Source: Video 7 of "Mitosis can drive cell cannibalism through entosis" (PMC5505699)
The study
The authors study entosis, in which one living epithelial cell comes to lie inside another (a cell-in-cell structure). It is usually studied in cells detached from matrix. They use cell lines, depletion of small GTPases such as Cdc42, drugs and tumour samples to ask what controls it in attached cells.

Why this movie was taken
It is part of a survey of adherent cancer cell lines under basal conditions. The cells are MCF7 human breast cancer cells, attached to a glass-bottomed dish, with no depletion or drug stated. Single panel: widefield time-lapse, DIC (grey) overlaid with Hoechst-stained DNA (blue), 20x objective. The labels "1" (white) and "2" (yellow) in the first frame mark two cells the authors follow. Images were taken every 8 min; the printed clock (h:min) runs from 00:00 to 13:20. The file repeats images (302 frames, about 101 distinct). No scale bar is visible in the frames seen.

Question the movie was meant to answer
Do attached, untreated MCF7 cells form cell-in-cell structures, and what do cells 1 and 2 and their nuclei do over this period?

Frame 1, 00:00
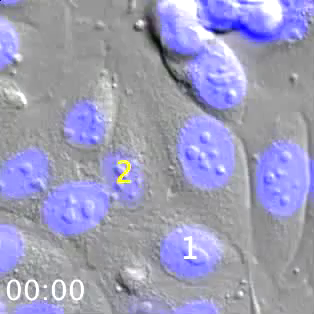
MCF7 cells are breast carcinoma cells that still make E-cadherin, so neighbours join through adherens junctions and spread as a sheet, held to the dish by matrix adhesions. In entosis, as known mainly from detached cells, a living cell with high actomyosin contractility pulls itself through cadherin contacts into a softer neighbour, ending up in a vacuole where it may die, divide or escape. Matrix adhesion and spreading should oppose this, so the movie asks whether untreated, attached cells do it anyway; another study of MCF7 monolayers found it in about 1.5–2% of cells (PMC5624876). Mitosis is one plausible route, because a dividing cell rounds up, stiffens and loosens its hold on the matrix.

At the start, cells 1 and 2 both look like spread interphase cells. Their Hoechst-stained nuclei are intact, with nucleoli in relief and no condensed chromosomes, and neither is enclosed by a vacuole rim or indented into a crescent. Cell 2's nucleus is fainter than most and smaller than all but one of its neighbours', perhaps from lower DNA content, weaker dye uptake or a different focal height. Cell borders are hard to trace in the flat sheet. The cluster at the upper edge is thicker, with strong DIC relief and crowded nuclei; those cells are probably piled up or weakly spread, and overlap alone does not show internalisation.

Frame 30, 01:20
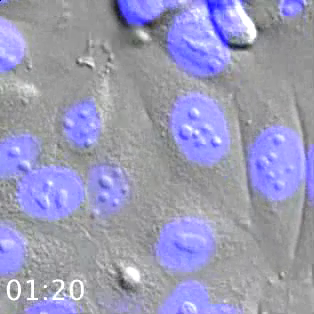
Cells 1 and 2 stay in interphase and attached: their nuclei keep nucleoli in relief, no chromosomes condense, and neither cell rounds up or gains a vacuole rim. Neither has begun mitosis or entry into a neighbour.

Cell 2's nucleus broadens from a narrow oval to a rounder profile, probably because the cell is flattening or its neighbours press on it less as they shift. Its area grows by about a tenth from 00:16 while its Hoechst brightness falls by about a tenth, so its total signal stays level. That is what a flattening nucleus with constant DNA would show, and its nucleoli are now sharp.

Elsewhere the sheet rearranges by slow migration. A thin tail beside cell 1 retracts, as expected when actomyosin pulls in a cell's rear after its adhesions release. In the upper cluster, one cell's nucleus broadens and its steep DIC edge fades, so it is probably spreading, while rounded cells shift around and over it. One looks elongated against it by 01:20, but without an enclosing rim this is contact or overlap, not internalisation.

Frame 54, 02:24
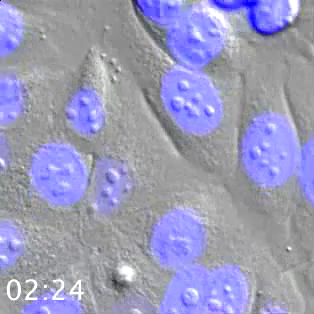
Cells 1 and 2 remain in interphase and attached, with no chromosome condensation, mitotic rounding or enclosing vacuole. The nuclei are being reshaped as the sheet shifts. Cell 2's faint nucleus narrows again while the large nucleus beside it goes from a wide oval to nearly round, and the border between them sharpens. This reversal suggests that changing tension and crowding mould these nuclei, rather than cell 2 steadily flattening. Cell 2's Hoechst signal also dims as it narrows, and its total falls by about a quarter; DNA content cannot drop like this, so the nucleus is probably drifting out of focus.

The clearest movement is in the cell below the upper cluster: its nucleus moves toward the cluster until the two nuclei almost touch, and its long left edge gains relief. The cell is probably thickening or pulling that margin in. The adjoining cluster nucleus becomes more compact, losing its crease as nucleoli become distinct, so the spreading suggested earlier does not continue. The elongated cell that pressed against it has rounded and moved away, which supports transient contact or overlap rather than entry. Nearby, the small-nucleus cell gathers into a thicker, tapered process, consistent with partial retraction.

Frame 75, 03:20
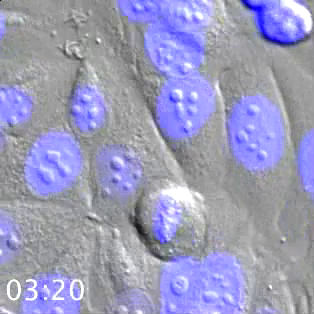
Cell 1 enters mitosis beside cell 2; its nucleus can be followed from the labelled start without a break. Its nucleoli fade into granular chromatin by 02:48, as in prophase. Within the next 8 min the cell rounds up around condensed chromosomes, which gather into a narrow plate by 03:20. This looks like metaphase seen edge-on, with the spindle axis roughly parallel to the dish.

In other cells, Cdk1 activity weakens focal adhesions while RhoA-driven cortical actomyosin and osmotic pressure round and stiffen the cell; that probably explains the fast shape change here. The steep DIC edge and small blebs fit a tense cortex. Cell 2 stays in interphase, its faint nucleus broadening as the rounded cell presses close. This contact could favour entosis, but no vacuole rim surrounds the dividing cell, and ordinary mitosis looks the same so far.

In the upper cluster, nuclei now overlap with curved outlines crossing, which fits cells piling up but does not establish internalisation.

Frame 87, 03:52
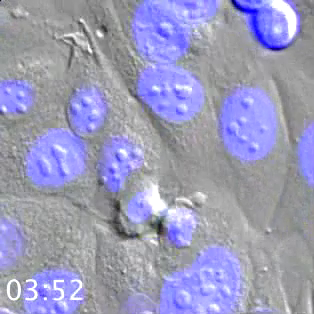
The dividing cell moves from metaphase through anaphase into cytokinesis, and its division pushes one daughter against cell 2. The metaphase plate persists until 03:36 but tilts, so the spindle axis turns toward cell 2. Within the next 8 min the sister chromatids separate into two masses, and by 03:52 a deep furrow lies between two small, rounded daughters. In other cells, loss of cohesin allows this separation, then spindle elongation and a RhoA-driven actomyosin ring divide the cell. The blebs beside the far daughter fit high cortical tension.

Cell 2's nucleus, broadly convex until 03:44, is now notched where the near daughter sits. Its Hoechst signal climbs by about a quarter from 03:28, before the notch, while its area holds and the small-nucleus neighbour's brightness does not change. Compression alone would conserve the total signal, so cell 2's nucleus is probably being lifted into better focus by the crowding beside it, which weakens low DNA content as the reason for its earlier dimness. A crescent nucleus is typical of an entotic host, so entry may be starting, but external pressure or overlap could dent it too, and no complete vacuole rim is resolved.

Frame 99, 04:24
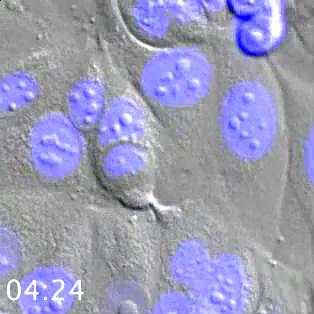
The daughter beside cell 2 now appears to be entering it, so the notch seen earlier was probably the start of entosis. The advance is fast until 04:08, then slows: a smooth rim caps the daughter's leading side, pushing cell 2's nucleus away and leaving it with a concave face, while cell 2's outline bulges around the daughter. In detached-cell entosis, cadherin contacts at the front and actomyosin contraction at the rear drive such entry; here, residual mitotic stiffness and rounding may help.

Entry looks incomplete, because a narrow stalk still points from the daughter's rear toward its sister. This is probably the intercellular bridge or a retracting tail, and overlap is not fully excluded. A faint Hoechst speck on the stalk from 04:00 to 04:16 favours the bridge, perhaps with chromatin caught in it, which delays abscission in other cells (PMC4855533); colour bleed from the compressed video could mimic it. Both daughters have re-formed smooth interphase-like nuclei, but the sister moves away and flattens into the sheet, so the two behave differently despite sharing a mitosis.

In the upper cluster, a broad curved margin sharpens around distorted nuclei, suggesting that a cell is rounding or thickening; enclosure is unproven.

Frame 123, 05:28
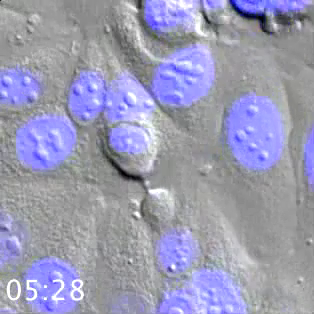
The daughter stalls partway into cell 2, then the pair draws tighter. Until 05:12 the daughter's nucleus and cell 2's nucleus creep forward together at about a tenth of the entry speed, with little change in their spacing, and the stalk persists; by 05:28 the daughter has shortened and rounded, and it and cell 2's nucleus have shifted further from the stalk. The stalk is now a thin thread ending in a rounded, Hoechst-negative bulb. The sister's nucleus has moved toward that bulb, so the bulb is probably her cytoplasm pulled out along a persistent midbody bridge, though a retracting tail is still possible. That tether may have slowed entry, and actomyosin contraction at the daughter's rear could explain the late tightening. Cell 2's nucleus remains capped over the daughter's sharp leading rim, but the thread suggests closure is incomplete.

In the upper cluster, a cell pulls in its margin and rounds up on thin tethers. It briefly flattens the nucleus below, which then turns and regains an oval shape, showing that contact alone can dent a nucleus without entry.

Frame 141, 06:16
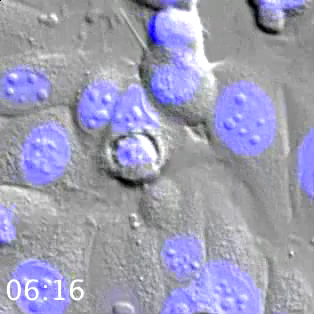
The daughter now sits deeper in cell 2 and appears almost fully enclosed. From 05:44 a clear gap opens between its leading side and the rim, and by 06:16 it has spread down both flanks. The gap probably reflects a forming entotic vacuole, with the daughter contracting or fluid collecting around it. The thread thins and is no longer distinct by 06:16, while the bulb flattens toward the sister, which supports it being her cytoplasm on a bridge now resolving. The rear rim is still unclear, so closure is not proven. The daughter's nucleus remains intact, with no obvious sign of death.

Cell 2's nucleus is squeezed into a triangle and gains a crease by 06:08, on the side facing a neighbour that is entering mitosis. That neighbour's nucleoli dissolve into granular chromatin between 05:44 and 06:00, as in prophase; its nucleus rounds and its margins pull in, leaving thin retraction fibres. A compact, steep-edged cluster cell also moves down against it, but contact or overlap explains this.

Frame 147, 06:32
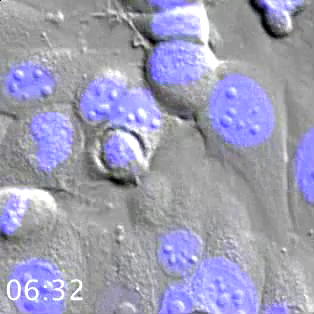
The daughter stays lodged in cell 2, but sealing at its rear remains unproven. The space around its front and flanks persists, so the forming vacuole is not a passing gap. By 06:32, however, a short spike points from its rear toward the sister's flattening bulb. A remnant of the bridge or a retracting tail may therefore remain, and the earlier loss of the thread may have been a loss of visibility. The daughter's nucleus is still intact.

Cell 2's nucleus loses its crease and widens over the vacuole as the mitotic neighbour's chromatin shifts away. This supports local compression as the crease's cause. The neighbour has passed prophase: it is fully rounded, and its coarse chromatin mass has no smooth nuclear outline and no edge-on plate by 06:32, so it is probably in prometaphase or in metaphase seen face-on.

Two other cells are also dividing. At the left edge, one rounds up with its chromosomes in a bar, probably a metaphase plate seen edge-on. In the cell left of the entotic pair, nucleoli fade by 06:24 and the nuclear outline becomes irregular by 06:32, suggesting late prophase or nuclear-envelope breakdown. Neither is entering a neighbour.

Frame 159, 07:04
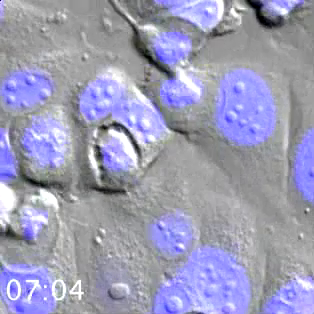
Cell 2 now holds the daughter in an enlarged, more sharply bounded vacuole. The space widens at the front and along the left flank, then persists, probably through fluid accumulation or contraction of the inner cell. The rear spike is last visible at 06:40 and the sister's bulb flattens into the sheet by 06:48. The tether has therefore probably been resolved, though the rear seal is not directly visible. Cell 2's nucleus stretches along the vacuole and is partly overlapped by the nucleus of the small-nucleus cell that has sat beside it since the start, while the daughter's nucleus remains intact.

The rounded neighbour keeps a broad, coarse chromatin mass until 06:48, as in metaphase seen face-on, then shows two separated chromatid sets by 06:56 and a deep furrow by 07:04. The left-edge cell also leaves metaphase and appears to be dividing, with blebbing margins, while the cell left of the pair rounds around irregular condensed chromatin, probably in prometaphase. None is visibly entering a neighbour, so mitosis and contact alone do not guarantee entosis.

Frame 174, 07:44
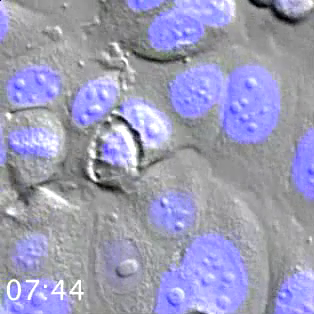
The daughter stays lodged in cell 2 and its space now reaches further round its rear, where a clear pocket opens by 07:44. This supports near-complete enclosure, through fluid accumulation or shrinkage of the inner cell, though the seal itself is not resolved. Its chromatin looks more compact and uneven, but one such frame does not establish death. Cell 2's nucleus parts from the small-nucleus neighbour's as the vacuole tip pushes between them from 07:20. Cell 2's is moulded against the rim, as expected of the host, while the neighbour's regains a smooth oval, so the vacuole bends the nucleus of the cell that holds it.

The cell left of the pair forms a metaphase plate by 07:20. Chromatin outside the plate, toward one pole, disappears by 07:36, as if late chromosomes had congressed. The plate then holds, consistent with the spindle checkpoint delaying anaphase.

The upper division's daughters quickly regain smooth, rounder nuclei and separate, while the visible left-edge daughter flattens as blebbing subsides. Neither division visibly leads to entry, so re-spreading after mitosis remains an alternative to entosis.

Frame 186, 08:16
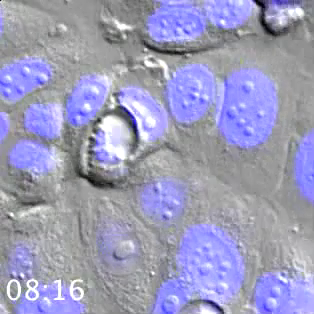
The daughter inside cell 2 is losing its compact shape, probably an early sign of damage. Its chromatin stays uneven and shifts toward the far flank, while from 08:08 a smooth, bright dome swells toward the vacuole's tip and rounds out the rim by 08:16. The dome could be a large bleb, a swelling vacuole within the inner cell or fluid in the entotic vacuole. Known entotic death usually involves LC3 recruitment to the vacuole and lysosomal digestion, but nothing here reports those steps, and death is unproven. Cell 2's capping nucleus is pressed into a narrow, concave profile, as expected if the swelling pushes on it.

The cell left of the pair satisfies its checkpoint: its plate becomes a broad mass at 07:52 (anaphase onset or a tilted plate), then two sets with a furrow by 08:00. Smooth daughter nuclei re-form by 08:16, with no entry into cell 2, despite its proximity.

At the lower edge, a rounded, steep-rimmed body abuts two nuclei, possibly another vacuole or internalised cell.

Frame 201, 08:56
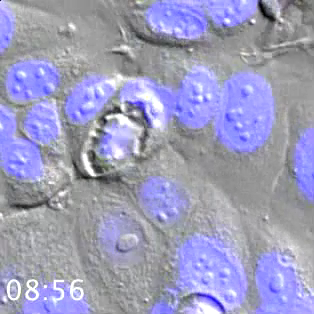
The daughter inside cell 2 is now shrinking away from its vacuole wall, and its surface is breaking up, which strengthens the case for damage. The bright dome fills the vacuole's tip until about 08:32. A clear gap opens beyond it by 08:40, so the dome most likely belonged to the inner cell, as a large bleb or internal swelling, and was not simply vacuole fluid. By 08:48 the gap is a pocket pressed into cell 2's capping nucleus, and by 08:56 small rounded bodies occupy it, probably new blebs or shed fragments. In another study of MCF7 monolayers, inner cells likewise shrink and send short protrusions to the vacuole wall before they degrade (PMC5624876). The daughter's outline is ragged and its chromatin uneven, but Hoechst signal persists, so digestion is not shown and death remains unproven. Cell 2's nucleus bends around the pocket yet stays intact, as expected of a living host.

To the left, the recent daughters' nuclei are still coarse-textured and only beginning to show nucleoli, so they are re-entering interphase outside cell 2. At the lower edge, the smooth-rimmed body persists and the large nucleus is now concave against it, consistent with another vacuole, though its contents are cut off.

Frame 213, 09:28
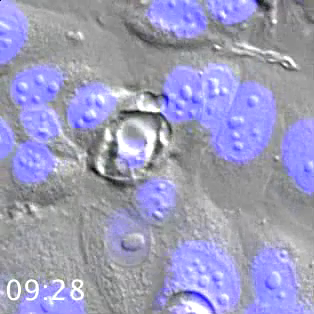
The daughter inside cell 2 is cycling between swelling and withdrawal, so the shrinkage I described at 08:56 was not a steady collapse. A smooth dome refills the vacuole's tip by 09:12 while the chromatin is confined to the opposite side. By 09:20 the daughter has drawn in, leaving a smaller protrusion on its flank. Large blebs that extend and retract usually need a working actomyosin cortex, so it may still be alive. By 09:28, though, a rounded, Hoechst-poor region occupies much of it, probably an internal vacuole or overlying bleb, and its chromatin is reduced to a small mass beside this. That fits worsening damage, but does not show digestion.

Cell 2's nucleus slips off the vacuole between 09:12 and 09:28, regaining a convex oval with distinct nucleoli. Its deformation was therefore largely reversible compression, as in a living host. Small, rounded vesicles now lie in its place just outside the rim; they could be host vacuoles, buds from the entotic vacuole or blebs pushing outward.

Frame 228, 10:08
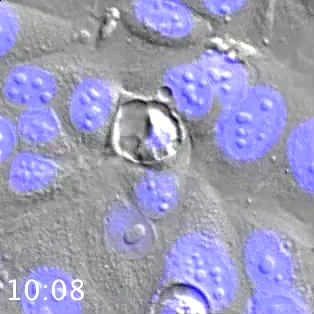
The daughter inside cell 2 appears to be losing its integrity, with the balance shifting from reversible blebbing toward collapse. A smooth, Hoechst-free region spreads from the vacuole's tip between 09:36 and 09:52, while the chromatin becomes ragged and perforated. By 10:00 this region fills about half the vacuole, and the remaining dense material and Hoechst signal are packed against the flank nearest cell 2's nucleus, where they stay at 10:08. The clear region could be a swollen compartment or giant bleb, or fluid left as the inner cell shrinks. Osmotic swelling or failing membranes would fit, and death now seems likely, but without a viability or lysosomal marker neither death nor digestion is proven.

Cell 2 keeps an intact rim and a convex nucleus with distinct nucleoli. One vesicle persists outside the rim while others come and go, suggesting active remodelling there.

At the lower edge, mottled Hoechst signal inside the smooth-rimmed body strengthens the case for another internalised cell, although overlap remains possible.

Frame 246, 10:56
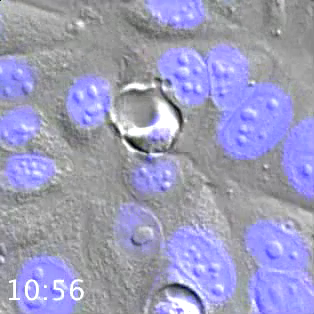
The daughter inside cell 2 is becoming a thin, dense remnant around one large clear compartment, though its contents still move. At 10:16 dense material spreads back across the vacuole's tip and then withdraws, so the collapse I described is not a simple one-way process. From 10:40 the clear region acquires a smooth, rounded edge, and the cytoplasm forms a crescent around it. This favours a swollen internal vacuole or giant bleb over loose fluid left by shrinkage. Hoechst signal shifts along the crescent and by 10:56 is a small mass near the vacuole's base. Nuclear compaction or breakdown would fit, but rotation could hide some chromatin, and death and digestion remain unproven.

The entotic vacuole draws in and its left rim folds by 10:32–10:40, then rounds out again, probably as fluid and cortical tension rebalance. Cell 2's nucleus stays convex with distinct nucleoli and now shows a sharp border with the nucleus that overlapped it, consistent with a healthy host. The vesicle between nucleus and rim becomes smaller or flattened.

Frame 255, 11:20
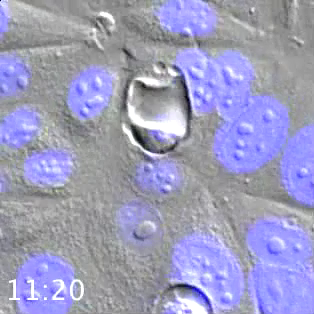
The clear compartment in the entotic vacuole is expanding again, pushing the daughter's dense remnant toward the vacuole base. It is still round, with a thick crescent beside it, at 11:04; by 11:12 it has spread toward cell 2's nucleus and the crescent there has thinned. By 11:20 it fills most of a longer vacuole. Osmotic swelling of a giant bleb or internal vacuole is likely, but its separate round edge is now lost, so fluid around a shrinking daughter is again plausible. Hoechst signal remains mainly a small basal mass with a faint streak above it, so DNA persists and complete digestion has not occurred.

As the vacuole shifts and widens against it, cell 2's nucleus is flattened along the rim by 11:12 and overlaps its neighbour more by 11:20. Its recovery was therefore temporary, though its nucleoli stay distinct, as expected in a living host. Several small vesicles now cluster outside the vacuole's tip, probably from continuing membrane remodelling or blebbing.

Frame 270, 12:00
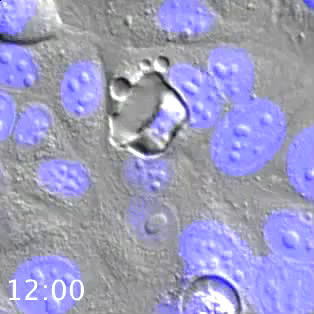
The contents of cell 2's vacuole stay arranged as before until 11:44, then turn abruptly. By 11:52 the daughter's dense remnant and Hoechst signal shift from the base toward cell 2's nucleus, and by 12:00 they form a broad band along that flank, opposite the clear compartment. More chromatin is visible than I inferred, so the earlier "small mass" was partly a matter of orientation. DNA clearly persists, although an inner cell this distorted is probably dying.

The vacuole's outline becomes angular and its tip draws back, leaving granular material and vesicles outside it. One grows large by 12:00. These could be fission products of the vacuole, which in other work accompany its shrinkage and nutrient recovery, or blebs; no membrane marker separates these. Cell 2's nucleus pulls partly away from its neighbour and stays intact with distinct nucleoli.

At the upper left, a cell loses its tail and thickens by 12:00, probably through actomyosin retraction. More of the lower smooth-rimmed body is now visible, with bright, uneven Hoechst inside and a nucleus bent around it, further favouring a second internalised cell.

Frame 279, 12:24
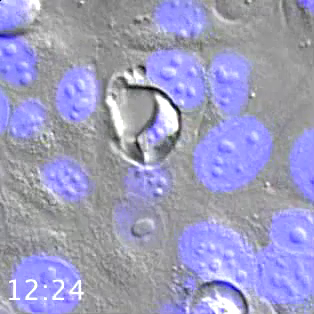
The daughter's remains hold their new arrangement while the entotic vacuole around them crumples and then rounds up. At 12:08 its side away from cell 2's nucleus is puckered, but by 12:24 most of the rim is smooth again and the clear compartment is smaller. Fluid loss followed by recovery of membrane or cortical tension could explain this. The dense remnant becomes a smooth crescent cupping the clear compartment, again favouring a pressurised bleb or internal vacuole. Its Hoechst signal stays along the same flank, so the DNA has not been fully digested.

The large vesicle outside the rim is lost by 12:08, too quickly to suggest a stable fission product; it may have been a bleb that retracted, or a vesicle that fused back or collapsed. Smaller ones persist, packed near the tip.

Cell 2's nucleus slides toward the tip, broadens and separates clearly from its neighbour, its nucleoli distinct. The host therefore still looks healthy and its nuclear compression is again partly reversed.

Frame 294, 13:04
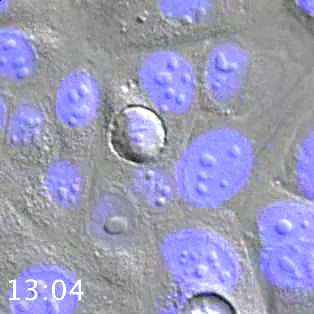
The entotic vacuole in cell 2 loses its large clear compartment and contracts around the daughter's remains. The rim buckles at 12:32–12:40 while the compartment is still present. By 12:48 the compartment has gone, and by 12:56 the vacuole is a compact body of roughly half its former projected area, smooth and rounder by 13:04. Fluid loss or collapse of a giant bleb or internal vacuole fits this speed better than gradual digestion. Membrane fission may contribute, as a granular patch and a few vesicles remain where the tip was.

The daughter's Hoechst signal spreads from a flank band into a broad, uneven patch across the body. Much DNA therefore persists, and its earlier narrowness was partly compression or orientation. No smooth nucleus with clear nucleoli returns, so a dying or dead cell remains likely, but neither death nor digestion is proven.

Cell 2's nucleus, freed from most of the pressure, is a smooth oval with distinct nucleoli, as expected in a living host. The lower smooth-rimmed body persists.

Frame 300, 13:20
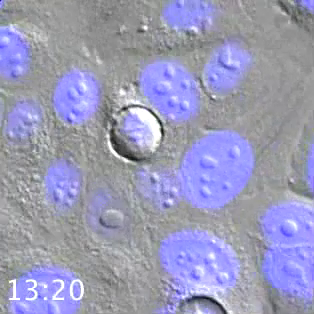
The entotic vacuole in cell 2 settles after its collapse, and the daughter's remains stay inside it. The body hardly shrinks further, but by 13:12 its lower margin is smoother and by 13:20 it is nearly circular, as expected if membrane or cortical tension evens out around a small, dense content. The Hoechst patch becomes more compact and shifts away from cell 2's nucleus by 13:20, probably through rotation or further condensation; no normal nucleus returns. A few vesicles persist at the old tip in granular cytoplasm, which fits continued membrane remodelling.

Cell 2's nucleus slides along the vacuole, intact and with distinct nucleoli, while the neighbouring nucleus narrows and tilts away as the sheet shifts.

Over the movie, then, a daughter of cell 1, in an attached, untreated MCF7 sheet, entered cell 2 soon after mitosis and became a probably dead remnant. Cell 2 survived without dividing. A smaller vacuole holding a remnant matches the late stage seen in other MCF7 monolayers, where this stage lasts more than a day (PMC5624876), so unfinished degradation at 13:20 is expected. Several other divisions led to no visible entry, so mitosis may favour entosis but does not suffice. Death and lysosomal digestion remain unproven.

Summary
E-cadherin contacts, matrix adhesion and cortical actomyosin tension set whether neighbouring epithelial cells stay side by side or one enters the other. Here, cell 1 leaves interphase at 02:48, rounds into metaphase by 03:20 and divides by 03:52. One daughter presses into cell 2, denting its nucleus, and appears to be entering by 04:24. Its sister re-spreads. Entry stalls while a thread, probably the midbody bridge, links the sisters, and tightens by 05:28. A bounded vacuole opens around the daughter between 05:44 and 07:44. Residual mitotic rounding and stiffness probably helped, though this movie does not measure tension.

From about 07:44 the daughter's chromatin becomes uneven. Clear compartments swell and retract from 08:08, fill much of the vacuole by 10:00, and collapse by 12:48, when the vacuole loses about half its area. A compact, Hoechst-positive remnant remains at 13:20. This order of shrinkage, protrusion, nuclear distortion and a smaller vacuole resembles entosis in other MCF7 monolayers (PMC5624876). Cell 2's nucleus, repeatedly deformed, stays intact with nucleoli, as expected of a living host.

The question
Yes: at least one attached, untreated MCF7 cell enters a neighbour. Cell 1 divides and one daughter becomes enclosed by cell 2; cell 2 does not divide, and its nucleus bends around the daughter and later recovers. The movie answers this fairly clearly. Division (03:20–03:52), the capped nucleus (04:24) and the vacuole (07:44 onward) make internalisation convincing. The labels vanish after 00:08, but cell 1's nucleus can be followed into mitosis and cell 2's into the capped host, and the extra nucleus beside the vacuole belongs to a small-nucleus neighbour present from the start. The rear seal is never resolved. The daughter's death is likely but unproven, and digestion is not shown. One field cannot give a frequency or show that mitosis causes entry.

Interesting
1. Sisters from one mitosis behave differently: one enters cell 2 and the other spreads (03:52–04:24), while three other divisions followed produce no visible entry. Spindle tilt toward cell 2, local adhesion or a compliant host might decide this. The difference is clear, the cause a guess. Test by scoring many divisions with cadherin and myosin reporters, and by altering spindle orientation or host contractility.

2. The inner cell swells and retracts repeatedly before abrupt collapse (08:08–12:48). This could be giant blebbing, internal vacuole swelling or fluid exchange with the entotic vacuole. I am confident of the cycles, not the compartment. Test with inner-cell membrane, vacuole-membrane, LC3, lysosomal and viability markers in 3D.

3. A thread and Hoechst-negative bulb join the entering daughter to its sister (04:24–06:40), suggesting that delayed abscission restrains entry. A faint Hoechst speck on the stalk at 04:00–04:16 could be trapped chromatin, which delays abscission in other cells (PMC4855533), or video colour bleed. Confidence is moderate that it is a bridge, low that it restrains. Test with tubulin, midbody and chromatin-bridge markers, then cut the bridge by laser.

